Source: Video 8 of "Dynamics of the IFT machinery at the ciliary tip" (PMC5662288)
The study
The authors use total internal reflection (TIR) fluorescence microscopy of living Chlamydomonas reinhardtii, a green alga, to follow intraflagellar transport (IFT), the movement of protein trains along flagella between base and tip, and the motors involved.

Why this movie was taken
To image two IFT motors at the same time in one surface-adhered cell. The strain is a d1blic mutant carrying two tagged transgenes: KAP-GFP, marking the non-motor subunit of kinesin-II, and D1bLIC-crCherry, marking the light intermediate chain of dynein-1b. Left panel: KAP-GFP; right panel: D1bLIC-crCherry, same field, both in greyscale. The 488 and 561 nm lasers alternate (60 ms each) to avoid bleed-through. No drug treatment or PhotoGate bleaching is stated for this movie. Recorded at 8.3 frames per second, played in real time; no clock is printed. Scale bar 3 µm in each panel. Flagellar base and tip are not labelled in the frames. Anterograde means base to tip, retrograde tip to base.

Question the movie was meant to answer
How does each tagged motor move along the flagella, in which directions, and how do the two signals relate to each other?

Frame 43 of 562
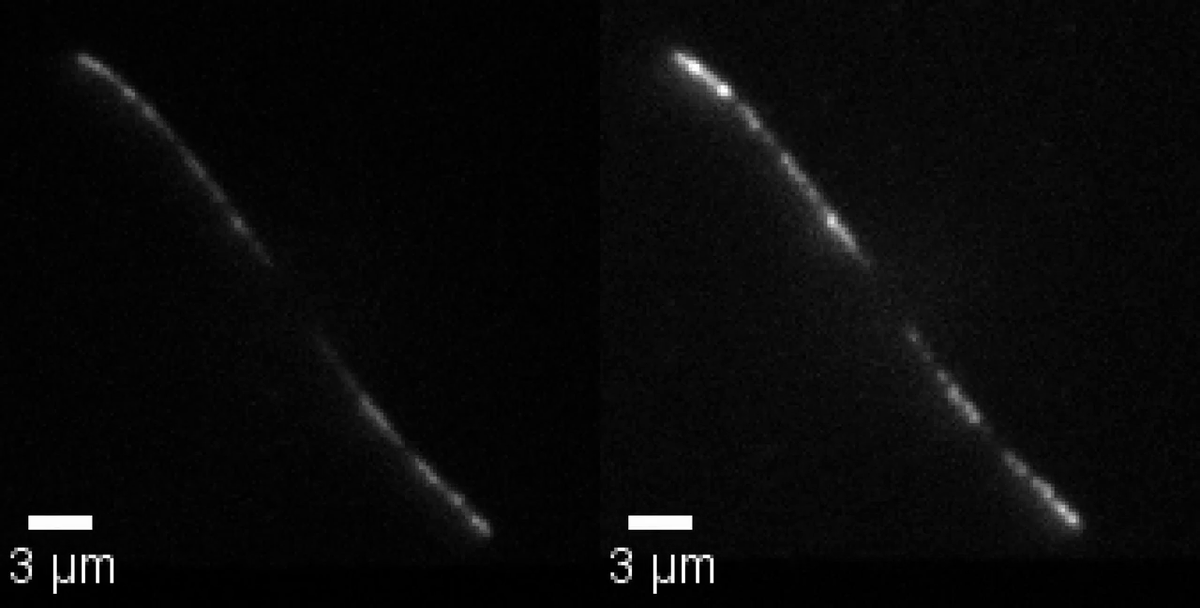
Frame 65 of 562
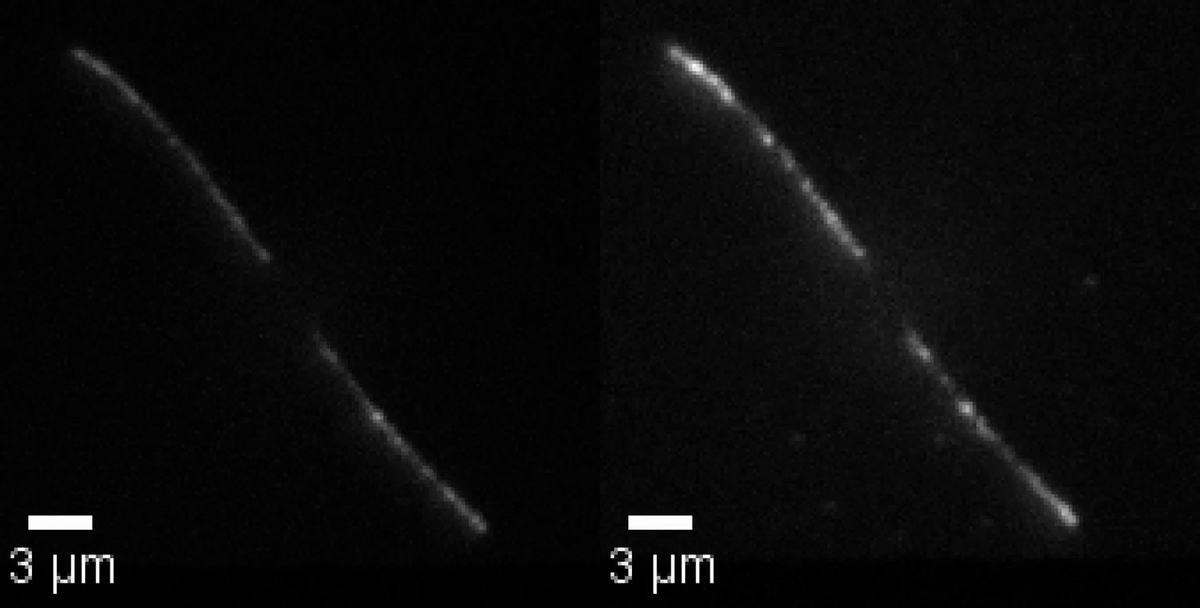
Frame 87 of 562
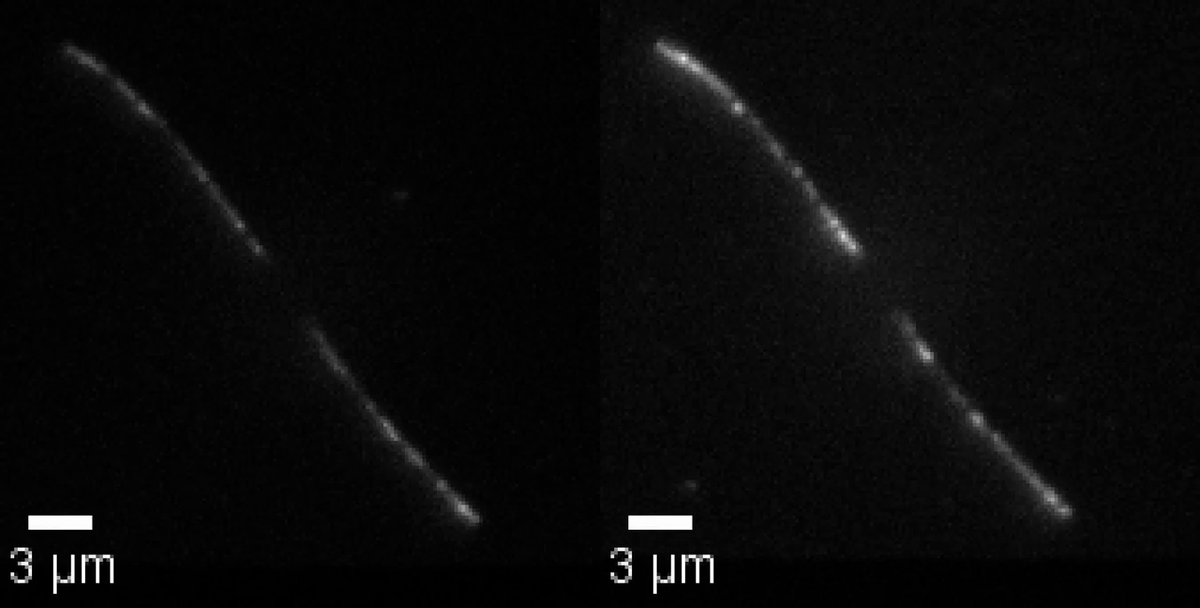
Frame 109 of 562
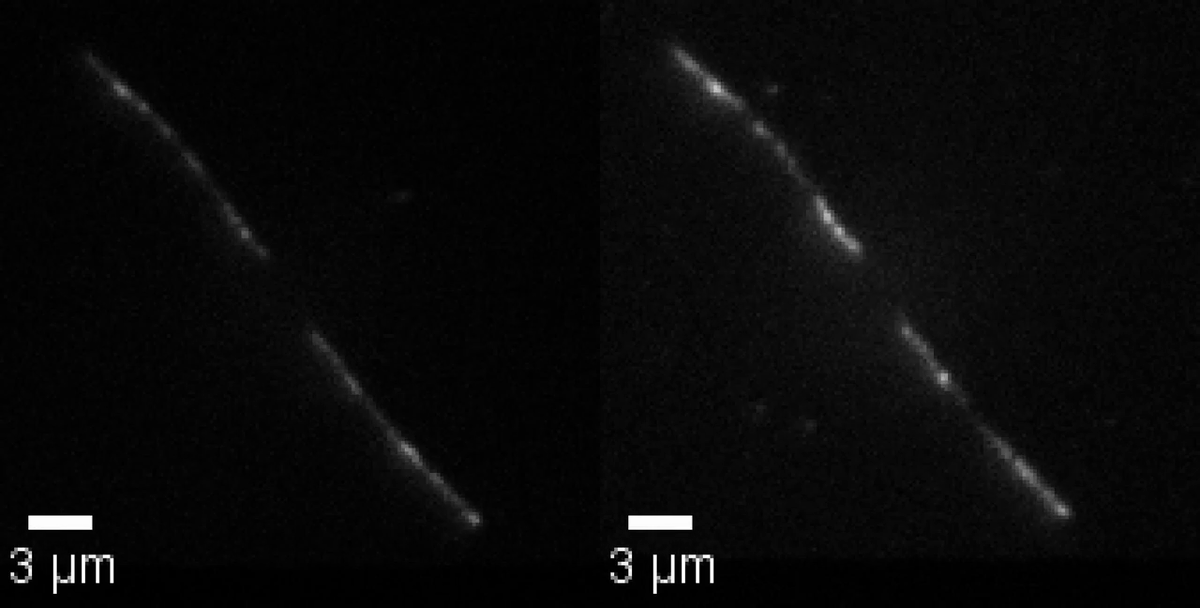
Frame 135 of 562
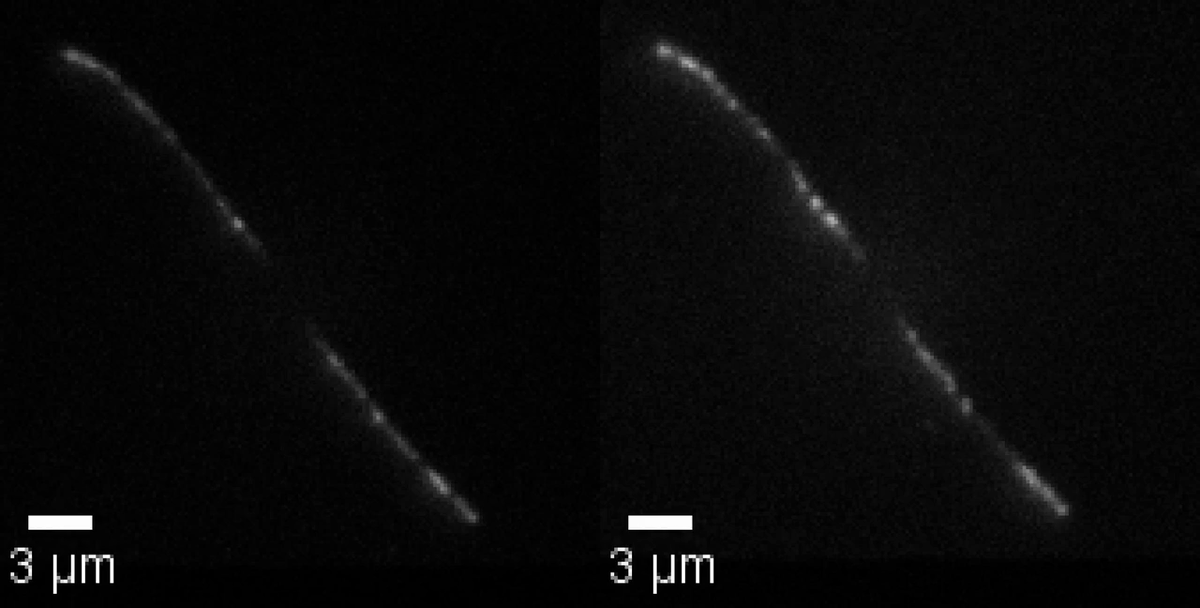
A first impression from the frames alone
A glass-fixed train that later ran tipward could have pushed the glide with kinesin-II. Seen: a proximal D1bLIC punctum stays almost fixed over the glass from about frame 64 to 87 while the cell glides with the upper flagellum leading, so the lower axoneme slides past it baseward. Between about frames 87 and 96 it starts to move, and by frame 109 it runs tipward at ordinary anterograde speed with a faint KAP partner. The glide dies out at about the same time. Known: gliding is attributed to dynein-1b on stopped returning trains, and paused outgoing trains were reported not to precede it. Inference: Note 4 dismissed this punctum because dynein there would pull the wrong way. Kinesin-II on a glass-tethered train would walk toward the tip and push the axoneme baseward, which is the direction this flagellum moved. The train may also be a passive tether, and the cluster near the upper base, also nearly fixed over the glass, is the conventional dynein candidate. One event cannot separate these.

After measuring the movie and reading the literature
Glass-held outgoing train coincides with a glide
In one glide of one algal cell, an outgoing train carrying both motors stood still over the glass for about 0.9 s while its flagellum slid past it, but trains often linger near the flagellar base, so whether this one was gripping the glass or its kinesin pushed the cell is untested.

The deciding tests could not be run: there is one event, in one of two glides of one cell, with no motor inhibition. The second glide does not support the proposal.

What is seen is real. In kymographs of the distinct images, an outgoing D1bLIC punctum in the lower flagellum moves tipward at 1.5 µm/s, stands still over the glass for about 0.9 s, and then runs tipward at 2.2 µm/s. Meanwhile the axoneme slides baseward past it at 0.7-0.8 µm/s. KAP is on it during the hold, although the KAP position is noisier. The hold spans U15.5-23.0 and the glide U14.0/16.5-24.0; the limits overlap, so neither order is resolved, and a creep may come first.

What it means is open. If kinesin-II was engaged and loaded by a tether, it would push this axoneme baseward, the way it moved. That is inference. Against it, proximal trains often linger: 20 of 59 proximal windows are slow compared with 7 of 54 in mid-flagellum, and 9 of 59 against 0 of 54 are glass-fixed (windows overlap). So the hold may be ordinary proximal slowing that happened to cancel the glide. Holds also occur with little glide. In the second glide, a mostly KAP-poor cluster lingers at the trailing base during slow creep and leaves before the fast phase starts.

The leading flagellum offers dynein candidates: a returning punctum that nearly stops at 9.6 µm before the glide and a spot near 13.2 µm, glass-fixed in windows during the glide. Neither is clean; the first is faint and drifts, the second brightens late, outlasts the glide and appears to leave tipward. Shih et al. found only returning-train pauses before glides, slower gliding without dynein-1b and faster gliding without kinesin-2, and proposed that paused outgoing trains oppose gliding. In a trailing flagellum that force would help; this is the only new twist.

I favour a briefly tethered outgoing train, passive or assisting, during a probably dynein-driven glide (about 50%), with slow proximal traffic a strong rival (33%). The source paper presents this cell in Figure 4a, apparently cropped beside the hold, without discussing it. Figure 4's supplements and the velocity histograms add nothing on pauses or gliding. Video 1 and Video 9 cells do not glide. Many two-colour glides, with outgoing holds scored in trailing and leading flagella and with each motor inhibited, would decide it.

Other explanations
(1) No tether: a slow or crowded proximal train whose axonemal speed happened to cancel the glide. About 33%. For: 20 of 59 proximal against 7 of 54 mid windows are slow, and 9 of 59 against 0 of 54 glass-fixed. Against: fixed for 7 frames while glide speed changes; the train slows from 1.6 µm/s and then recovers to 2.16.
(2) Kinesin-II on the held train as main driver: about 7%. For: KAP present, right direction, timing within 1-2 frames. Against: 0 of 1 other glides supports it; holds without glides; fla10 inactivation doubled gliding speed, dhc1b-3 cut it about fivefold, and no anterograde pause preceded a glide.
(3) Kinesin-II assisting without initiating: about 10%, included in the 50% of the leading explanation. Inference: an engaged kinesin slowed by a tether pushes the axoneme baseward; engagement is unseen.
(4) Merging of crossing trains or a bright illumination zone: about 10%. Two or three returning tracks reach the spot as it brightens from 66 to 137 units, and the mean D1bLIC profile has a bump near 19.8 µm. Against: KAP accompanies it, and a bright zone would not hold a train.

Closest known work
PMC3679542 (Shih et al. 2013; opened in passages). Same: trains pause over glass by FMG1-B adhesion in both directions (27 anterograde pauses), glides can stop when paused trains resume, and kinesin-2 on paused anterograde trains is proposed to exert force, there AGAINST dynein-driven gliding. Different: both motors imaged, the outgoing train is in the trailing flagellum and its hold overlaps the glide. What is left as new: one two-colour example of that overlap, and the idea that the same kinesin force would help from a trailing flagellum. PMC5662288 (source; opened): same cell, event not discussed. PMC12021028 and PMC7652414: search hits, not opened.

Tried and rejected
The first punctum track jumped to another train after U30; replaced by a guided track. Flagellar base edges and the lifting upper tip were too noisy for timing. Direction-filtered kymographs smear timing. The earlier claim that the second glide lacked a held trailing train was too broad: a D1bLIC cluster lingers at the trailing base before its fast phase. Speed-window scan recovers the known hold (U15, U18) and ordinary trains (mid-flagellum medians 1.8-2.0 µm/s), so it works, but picks only the strongest line per window and once locks on a crossing track. It was run on D1bLIC only. No coincidence probability is claimed: the event was chosen after the fact.

